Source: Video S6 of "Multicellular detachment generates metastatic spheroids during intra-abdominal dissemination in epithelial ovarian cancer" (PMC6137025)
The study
The authors grow human ovarian cancer cell lines as free-floating 3D organoids, film them live to look for cells leaving the organoid and to follow the fate of those cells, and also study how tumours spread in the abdomen of mice.

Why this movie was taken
It belongs to a set that combines live imaging of organoids with a marker of apoptosis. The cells are OVCAR3, an epithelial ovarian cancer line that forms loose organoids under these conditions. Organoids were made in hanging drops for 24 h, then moved to non-adhesive coated chambers in medium with 20% methocel, with no extracellular matrix around them. Grey is transmitted light (DIC). Red is CellEvent Red dye (2 µM), which becomes fluorescent where caspases 3 and 7 are active, a sign of apoptosis. Single panel, confocal microscope, 20× objective. In the methods, images were taken every 10 min for 15–22 h; this file has 41 frames, probably an excerpt. No clock or scale bar is visible.

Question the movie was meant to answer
Do cells leave the organoid during filming, alone or in groups, and does the caspase signal appear in them or not?

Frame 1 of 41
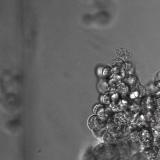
OVCAR3 cells here hold one another in a loose, free-floating aggregate. With no matrix to grip and a non-adhesive chamber, cell–cell contacts, in which cadherin junctions probably play the main part, must supply most of the cohesion. This resembles the ascites phase of ovarian cancer, when tumour cells survive as floating clusters before seeding the peritoneum. Normal epithelial cells that lose anchorage usually activate caspases and die (anoikis); carcinoma cells often resist this. The experiment therefore asks whether cells leave the aggregate, alone or in groups, and whether they do so alive or by apoptosis, which CellEvent would report once caspases 3 and 7 cleave it.

At the start, the organoid is poorly compacted: individual rounded cells bulge from its margin like grapes, and no smooth outer surface joins them. Those in the projecting lobe have few neighbours, so they are plausible candidates for release, though all are still in contact with the mass. Several small, highly refractile bodies could be rounded or dying cells, or simply cells lensing light above the focal plane. No caspase signal is discernible, so shape alone cannot establish death. Blurred bodies already lie apart from the organoid, out of focus; their origin predates filming and cannot be counted as detachment.

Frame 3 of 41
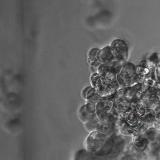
The organoid shifts and loosely rearranges as a connected mass, and no cell has left it. Over about 20 min, if the 10-min interval applies, the margin advances into the medium and the lobe's tip becomes a row of three rounded cells, still joined to the mass at their bases. This is too fast for growth. Most likely the aggregate is settling or rolling in the viscous methocel, bringing other cells into focus, since the blurred bodies outside barely change. Some loosening of cell–cell contacts could add to the spread, but the two cannot yet be separated.

Most of the highly refractile bodies have lost their brightness, which favours the earlier lensing explanation over death for them; one near the cleft between the lobes is still bright. CellEvent gives no convincing caspase-3/7 signal, at most a doubtful trace inside the mass, so the exposed tip cells show no sign of apoptosis. Deep crevices mark off clusters of cells, making group release plausible.

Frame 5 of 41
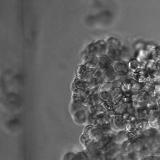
The organoid stays together and most likely rolls, turning a different, more closely packed face toward us. Between frames 3 and 4 most marginal cells can still be matched; by frame 5 the row of three tip cells can no longer be followed, and a broad, nearly continuous contour has replaced the grape-like edge. Active compaction, with actomyosin tightening cell–cell contacts, would also smooth the margin, but it should draw the mass inward. Here the margin moves outward, mostly in one frame step, while the blurred bodies outside stay put. Some local tightening is still possible.

Cohesion therefore seems to vary around the aggregate, and the crevices I took as possible lines of group release are less convincing now, though a notch remains lower on the margin. No cell is seen separating. CellEvent shows no clear caspase-3/7 signal, and the doubtful trace did not persist, although rolling could have carried it out of focus. The refractile cells near the cleft remain ambiguous.

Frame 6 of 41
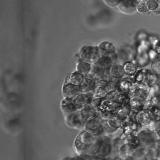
A second cohesive cell cluster has drifted into view above the organoid, sharply focused and separated from it by clear medium. It arrives from outside the field within one frame step, so its origin was not filmed. It could be a neighbouring aggregate or a piece shed out of view, and it cannot be counted as group detachment. Its cells stay tightly joined along a rounded edge, apart from a few granular cells bulging from one side.

The organoid keeps moving as a connected body. Its margin shifts further outward while its top sinks slightly, which fits rolling or settling better than spreading by cell migration. Individual rounded cells again scallop the edge, so the smooth contour in frame 5 was probably a passing view and not lasting compaction. Every marginal cell still has neighbours.

Near the cleft, one round cell has a crisper outline and the refractile bodies beside it stand out more. Dying cells could look like this, but CellEvent shows no caspase-3/7 signal there, and a change of focus would do the same.

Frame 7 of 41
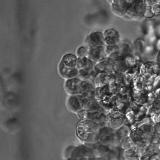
The organoid shifts and rotates while staying joined, and its outer cells now stand out as rounded pairs instead of a continuous sheet. Several marginal cells can still be matched and move together by about one cell diameter. The granular interior moves less, so rolling as a rigid body in one plane does not fit. The focal plane also begins to change here, because the fixed chamber wall sharpens in the same frame, so some outlines are new only because another depth is being viewed. Rotation in depth or slack contacts that let outer cells slide over the core could add to this. The shift reverses the slight sinking of the top in frame 6, which weakens steady settling as the cause.

One pair on the flank bulges further out, its two cells pressed together within a shared contour; they are probably more tightly joined to each other than to the organoid, but remain attached. The crisp round cell near the cleft has blurred, supporting focus over death. The second cluster has moved closer, with medium still between them where both edges are clear. No cell detaches, and CellEvent shows no caspase-3/7 signal.

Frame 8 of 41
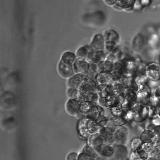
The organoid's outer cells keep their attachments while the plane through the mass changes. The flank pair and the two-cell tip at the top stay almost in place, and the pair still shares one contour, so its looser hold on the organoid has not led to release. Between and below them, different cell outlines appear, one narrowing to a wedge between its neighbours. Inside, the granular pattern is largely replaced. A small tilt or axial drift explains this more simply than the sliding of outer cells over the core I considered at frame 7, though local cell shape changes remain possible.

Lower down, a clearer recess now sets off a rounded group of cells, but they still adjoin the mass. The second cluster has moved away again, so its approach was probably passive drift, not attraction or fusion. Granular and refractile cells, including a sharply outlined one near the cleft, show no CellEvent signal; caspase-3/7 activation is still undetected, and no detachment is visible.

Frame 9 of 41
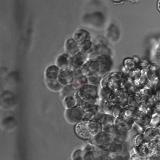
The organoid's outer lobe swings away from the granular core as a connected group of cells. The two-cell tip, flank pair and their neighbours keep their order while turning together, and the granular pair at the lobe's base barely moves, so the lobe pivots there. Contacts within the lobe therefore survive the swing. Rotation of the whole organoid probably explains much of this, but clear medium now enters between the upper lobe and the core's rounded edge. That revives the group-release possibility I played down at frame 5, although lobe and core still adjoin below.

CellEvent shows a faint patch among cells inside the lobe, away from its edge. This could be early caspase-3/7 activation, or a positive cell turned into focus; one weak frame cannot decide, and its neighbours remain unlabelled. A blurred, apparently unlabelled cell now lies just beyond the lobe, separated by medium in this view. Its departure was not seen, so it may have detached, drifted in or be attached at another depth.

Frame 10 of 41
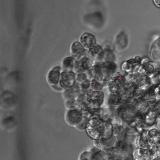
The organoid's lobe and core stay joined while turning in depth, and CellEvent now marks the core's upper shoulder, where apoptosis has probably begun or an apoptotic cell has come into focus. This patch is stronger than the one in frame 9. Weaker traces lie in lobe cells facing the core, but the earlier patch cannot be matched to one cell. The tip cells and flank pair show no signal, so caspase-3/7 activity does not coincide with the most exposed cells here.

The lobe's tip moves back toward the core, closing much of the upper gap, while a pale cleft opens lower down. This weakens the group-release reading. The granular pair also shifts past its rounder neighbour, so the lobe's base is not the fixed pivot I proposed at frame 9.

The blurred, unlabelled cell beyond the lobe shifts roughly with it, while another blurred body stays put. It may be attached at another depth or carried by the same flow; its detachment remains unproven.

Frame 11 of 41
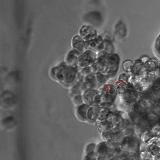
Two cells or small cell groups facing each other across the lobe–core junction have probably activated caspases 3 and 7. CellEvent is brighter and more compact at the core's upper shoulder and in the facing edge of the lobe, and both sites roughly follow the places marked in frame 10. This persistence makes real apoptosis more likely than a passing trace, though refocusing could still add to the brightening.

The lobe's base swings toward the core while its tip rises, so the lobe turns as a joined group. The pale cleft shifts with this turn, but cells still connect lobe and core above and below it. Apoptosis at the junction could weaken this link, but no separation is seen. Tip cells remain unlabelled. The flank pair becomes angular and its internal boundary indistinct; tilt explains this more simply than fusion.

The blurred cell beyond the lobe rises with the tip while another blurred body hardly moves, strengthening the case for attachment at another depth, although shared flow remains possible.

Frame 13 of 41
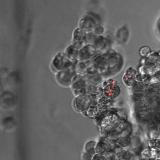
The link between lobe and core gives way at its upper end: the two CellEvent-positive cells that faced each other now sit on opposite banks of a channel of medium. Most of this opening occurs by frame 12, then persists and reaches further down the core's flank. Apoptotic cells often lose adhesion as caspases cleave junction proteins, so death here may have weakened the bridge; rotation pulling apart cells that merely overlapped in depth remains possible. The lobe still joins the mass below, so this is partial separation, not release.

CellEvent strengthens in the lobe-side cell, which has small rounded bodies beside it, possibly apoptotic blebs. It becomes dimmer and speckled on the core side, more likely through refocusing than caspase reversal. Most lobe cells remain unlabelled, and the flank pair again shows two contours, ruling against fusion.

An unlabelled round cell now protrudes from the core's top, still touching. The blurred cell beyond the lobe sinks while the tip rises, weakening my frame 11 case for attachment.

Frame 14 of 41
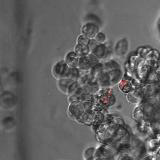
The lobe and core swing back toward each other at the top, so the partial separation of frame 13 is not progressing steadily toward release. The core's CellEvent-positive cell now touches, or overlaps in depth, the lobe's large rounded cell group. It faces a different neighbour from before, so this is not clear re-adhesion. Below this point the channel stays open and wider. The lobe sinks as a unit while the core advances, which fits rotation better than active migration.

CellEvent recovers in the core-side cell as its outline sharpens, supporting my view that its dimming was refocusing. The lobe-side cell stays positive though somewhat weaker, and both cells remain attached to their own sides, so caspase-3/7 activity has not yet led to their shedding.

The core's top now shows many small, rounded, unlabelled bodies. They could be blebs or small cells newly in focus, and the round cell that protruded there can no longer be singled out. The blurred cell beyond the lobe sinks with it this time, leaving its attachment unresolved.

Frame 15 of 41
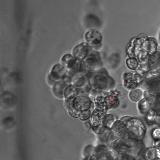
The lobe and core part again at the top, so the contact in frame 14 was probably brief touching or overlap in depth, not renewed adhesion. The lobe's large rounded group draws back and the core's top rises, leaving medium between them. The lobe's tip sinks and many of its cells present new outlines, which fits turning in depth better than migration. The lobe still joins the rounded group beneath it through granular cells, so neither has been released.

The CellEvent-positive lobe cell now bulges into the channel with small rounded bodies on its upper side, possibly apoptotic blebs, but remains attached. Across the channel, a granular cell near the former positive site keeps only a trace of signal; refocusing or a different cell turning into view explains this better than caspase recovery. A smooth, round cell just below it is unlabelled and still touches the core, so exposure to the channel does not itself coincide with caspase-3/7 activity.

The blurred cell sinks with the lobe again, compatible with attachment or shared flow.

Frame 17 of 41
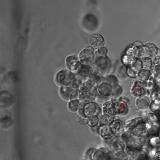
The two caspase-positive cells persist on their own banks of the channel, each still held by neighbours. CellEvent fades in both at frame 16, then returns at frame 17, most compactly in the lobe-side cell. The focal plane steps at frame 17, sharpening the fixed chamber wall as well, so refocusing explains the recovery better than a change in caspase activity; cleaved dye binds DNA, so the compact patch is probably the nucleus. On the core side, signal returns in the granular cell just above the smooth, unlabelled round cell, so the trace in frame 15 probably belonged to this same cell and not to a new one turned into view. That intact neighbour shows apoptosis staying local here.

Lobe and core appear to shift together in frame 17, keeping the channel at a similar width, but this coincides with the focal step and cannot show whether they are mechanically linked. Neither dying cell is shed. At the core's top, closely packed round outlines favour small cells over the blebs I considered at frame 14.

The blurred cell beyond the lobe has sunk along its channel side as the tip sinks too, compatible with attachment at another depth. It is distinct from the blurred body above the tip, which has stayed in place since the first frames.

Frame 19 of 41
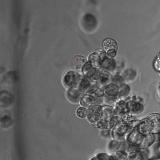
The core's upper part swings well away from the lobe and largely leaves the field, so the channel widens sharply while the lobe moves much less. The upper connection is therefore loose or absent in this plane. The lobe still adjoins large, rounded cells below, so complete group release is not shown.

The formerly caspase-positive lobe cell stays in place, now darker and crowned by small rounded bodies, which strengthens the case for apoptotic blebbing or fragmentation. Its CellEvent signal is absent in both frames. The nucleus may have left the thin confocal plane, or dye may have leaked from a late apoptotic cell; recovery is unlikely. On the lobe's outer side, a pale, granular cell with nearby fragments shows faint signal, so a second dying cell has probably come into view; its attachment is uncertain and its shedding was not seen.

A blurred round cell, probably the one followed beyond the lobe, lies beside the lobe's channel margin and shifts with it while the core swings away. This strengthens attachment to the lobe at another depth, without proving it.

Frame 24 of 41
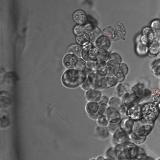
The lobe lengthens and thins at its base but does not detach. From frame 22 its tip rises by about two cell diameters while the flank cells stay nearly level. The focal plane steps at frame 23, which brings different cells into view, but most of the rise follows at frame 24, so turning in depth or slack contacts letting cells rearrange also contribute. Below, medium opens beneath the lobe, leaving what looks like a narrow bridge of a few cells, none with CellEvent signal. Group release looks more plausible here than at the upper channel.

CellEvent disappears from the lobe's outer side by frame 21, then appears on its channel side beside a disintegrating granular body. A blurred appendage was already there, so another late apoptotic cell has probably come into focus; its fragments trail at the margin. The core's upper part, which had almost left the field, swings back as a cohesive, unlabelled knob, and signal returns at the core's edge below it.

The blebbed cell first seen on the lobe's bank remains unlabelled, and it now leans on the cells beside the core, with medium between it and the lobe's rounded cells. If the lobe breaks away, this apoptotic cell may therefore stay behind.

The tip overlaps the stationary blurred body, probably in depth.

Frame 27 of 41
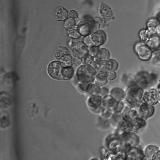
The organoid stays connected while its lobe fans out into small, loosely held branches. At the tip, four or so small cells form a thin strand that tilts outward, each touching the next. The whole lobe shifts the same way, so turning in depth explains much of this, but few contacts hold each strand cell.

The large flank body resolves into two cells with a clear boundary inside one contour. Rotation of an existing pair is the simplest reading; recent division or one cell enclosing another is possible. Medium now separates it from the large round cell beside it, yet cells above still hold it.

Below the lobe, several cells now fill the gap I took at frame 24 as leaving a narrow bridge, weakening group release there.

CellEvent persists beside the disintegrating body until frame 26, then vanishes as that body becomes a tapered, fragmenting outline, probably through refocusing. A blurred, unlabelled body appears in open medium at frame 27; its origin is unseen, so it is no proven escape.

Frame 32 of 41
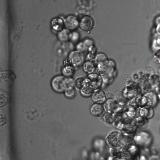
The lobe opens into a looser, branching chain of cells yet still does not detach. The largest changes, at frames 28 and 32, coincide with steps of the focal plane that sharpen the fixed chamber wall as well, while little changes between 30 and 31. Much of the new architecture is therefore a view at another depth, and active loosening is not shown. The tip strand becomes a short row over a narrow stalk of small cells, and medium is visible inside the lobe. At its base, the bridge to the core now looks about one cell wide. Two round, unlabelled cells hold it there, restoring the group-release possibility I weakened at frame 27. A third cell beside the flank pair probably came into view; no division is seen.

CellEvent reappears beside the fragmenting body at frame 28, fades at 29 and then vanishes. That body slides by about two cell diameters past the lobe's tip, much further than the tip cells themselves, so apoptotic debris is probably being shed here even though no intact cell leaves. At the core's edge the signal fades by frame 32, probably through focus. The leftmost tip cell becomes internally divided and refractile but remains unlabelled; overlapping cells or early damage could explain this.

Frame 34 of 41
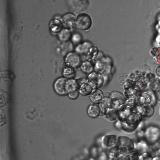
The core parts from the large cells beneath it, so the organoid's weak contacts are not limited to the lobe's bridge. These cells adjoin or overlap the core in frame 32, and by frame 34 a band of medium runs between them. The core's lower edge becomes smooth and rounded as the gap opens, and two cells facing it form a flatter edge. Turning in depth could expose a gap already present, and small bodies near the large pale cell may still connect the two sides, so complete group release is unproven. The separating edges carry no CellEvent signal.

The lobe stays attached through its narrow bridge, whose upper cell blurs and then sharpens again. The refractile tip cell remains unlabelled.

CellEvent appears clearly in a fragmented body at the lower edge of the core's upper knob, with a faint trace in the blebbed, granular mass on the core's shoulder. Because the fragmented body was already visible without signal, late caspase-3/7 activation or refocusing could explain it. A caspase-positive cell lay below this knob in frame 17 too, so this may be the same dying cell. The blebbed mass is probably the former lobe-bank cell, now on the core's side of the bridge.

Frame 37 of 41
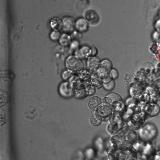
The lobe now looks released, or nearly so, as a cohesive group of roughly twenty cells. Its base still met the two-cell bridge at frames 34–35 and nearly touched it at 36. By frame 37 a thin band of medium, about a quarter of a cell diameter at its narrowest, lies between the lobe's lower edge and the bridge cells, which stay with the core. No focal step accompanies this change. It is the strongest candidate for group release so far, and neither facing edge carries CellEvent signal, so caspase-3/7 activity need not precede the parting. So thin a gap could hide a link at another depth, and earlier gaps reclosed.

The core's other gap closes, with cells filling it by frame 37, so my frame 34 reading of weak contacts there loses support. Cells also fill the space inside the lobe, where granular, unlabelled bodies appear; turning in depth is likelier than active compaction.

At the tip, a blurred, unlabelled round body shows beside the row from frame 36. It lies where the stationary body has been since the start, so the withdrawing row has probably uncovered it and no cell is leaving. CellEvent persists in the fragmented body below the core's upper knob, making true apoptosis there more likely.

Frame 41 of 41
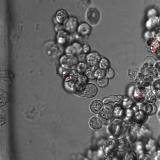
The lobe still looks parted from the core at the end, but it has not moved clear, so group release is supported and not proven. The gap stays a fraction of a cell diameter wide and narrows almost to contact in frames 38–40, where a pale round cell appears at the lobe's base and reaches toward the bridge cell. A link at another depth therefore remains possible. At the core's frayed edge, one bridge cell rounds up and is nearly surrounded by medium, without proven escape.

Within the lobe, CellEvent shows as a small patch near the base at frame 41, after the parting, so apoptosis or refocusing there cannot show that caspase activity drove separation. Signal returns in the blebbed mass on the core's shoulder in frames 38–40, then shows at frame 41 in a bright, rounded cell below it, and it persists in the fragmented body under the core's upper knob. Apoptotic cells therefore remain with the core, while most lobe cells stay unlabelled.

The tip row folds into a steep stack, and its refractile cell turns evenly granular, favouring overlap or focus over early damage. The stationary round body stays put as the row withdraws, confirming that it was not attached.

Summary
OVCAR3 cells hold together through cell–cell contacts alone, and these contacts look uneven: small groups stay joined while the links between groups thin. Times assume 10 min per frame. During the first hour (frames 1–7), the loose organoid turns and rearranges without visible detachment or clear CellEvent signal. From about 1.3–1.7 h (frames 9–11), caspase-3/7 signal appears where a lobe faces the core; by 2 h (frame 13), a channel of medium separates the two labelled sites. The lobe swings back and forth, still joined below, and the blebbed, formerly labelled cell on its bank comes to lie with the core. By 5.2 h (frame 32), the lobe's base appears held by a bridge about one cell wide, and by 6 h (frame 37) a thin band of medium separates it from the core. It remains a cohesive group of roughly twenty cells until 6.7 h (frame 41), mostly unlabelled. Passive turning probably explains much of the motion, and the focal plane steps at frames 7–8, 17, 23, 28 and 32, so sudden changes there partly reflect a new depth; active migration is not demonstrated.

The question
The movie answers partly. Frames 37–41 support release of one cell group, but weakly: the gap stays at about a quarter of a cell diameter or less at its narrowest, a link at another depth remains possible and the lobe never drifts away. CellEvent is absent from the parting edges at frame 37; a patch appears near the lobe's base only at frame 41. Most of the group is therefore without detectable caspase-3/7 activity, which does not prove every cell viable. No escape of an intact single cell is proven, though a fragmenting body with CellEvent signal beside it slides past the tip in frames 24–30, probably shed debris. Labelled cells remain held in frames 11–17, so signal alone does not mean shedding. Signal comes and goes, once in both cells together with a focal step, so absence in one frame is weak evidence, and one candidate event gives no frequency.

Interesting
1. The lobe keeps its cohesion while its base thins. Differences in junction strength could set where groups break off. Moderately confident in the pattern, not the cause. Test: 3D imaging of tagged E-cadherin, with mosaic knockdown or blocking antibody.

2. Caspase signal marks both sides of the upper junction before the channel opens there, yet the later parting at the base is unlabelled and leaves the blebbed cell with the core. Apoptosis might loosen some contacts without being needed for release. Low confidence, because rotation could expose an existing gap. Test: caspase inhibition, or laser ablation of single junction cells, scoring release in 3D.

3. A large flank body in frame 24 has a rounded profile inside its outline, and by frame 27 two cells share one contour. This could be cell-in-cell invasion (entosis, typically triggered by loss of matrix adhesion [PMC5505699]), but overlap or recent division is equally possible. Low confidence. Test: two-label membrane mixing, nuclear markers and ROCK inhibition.

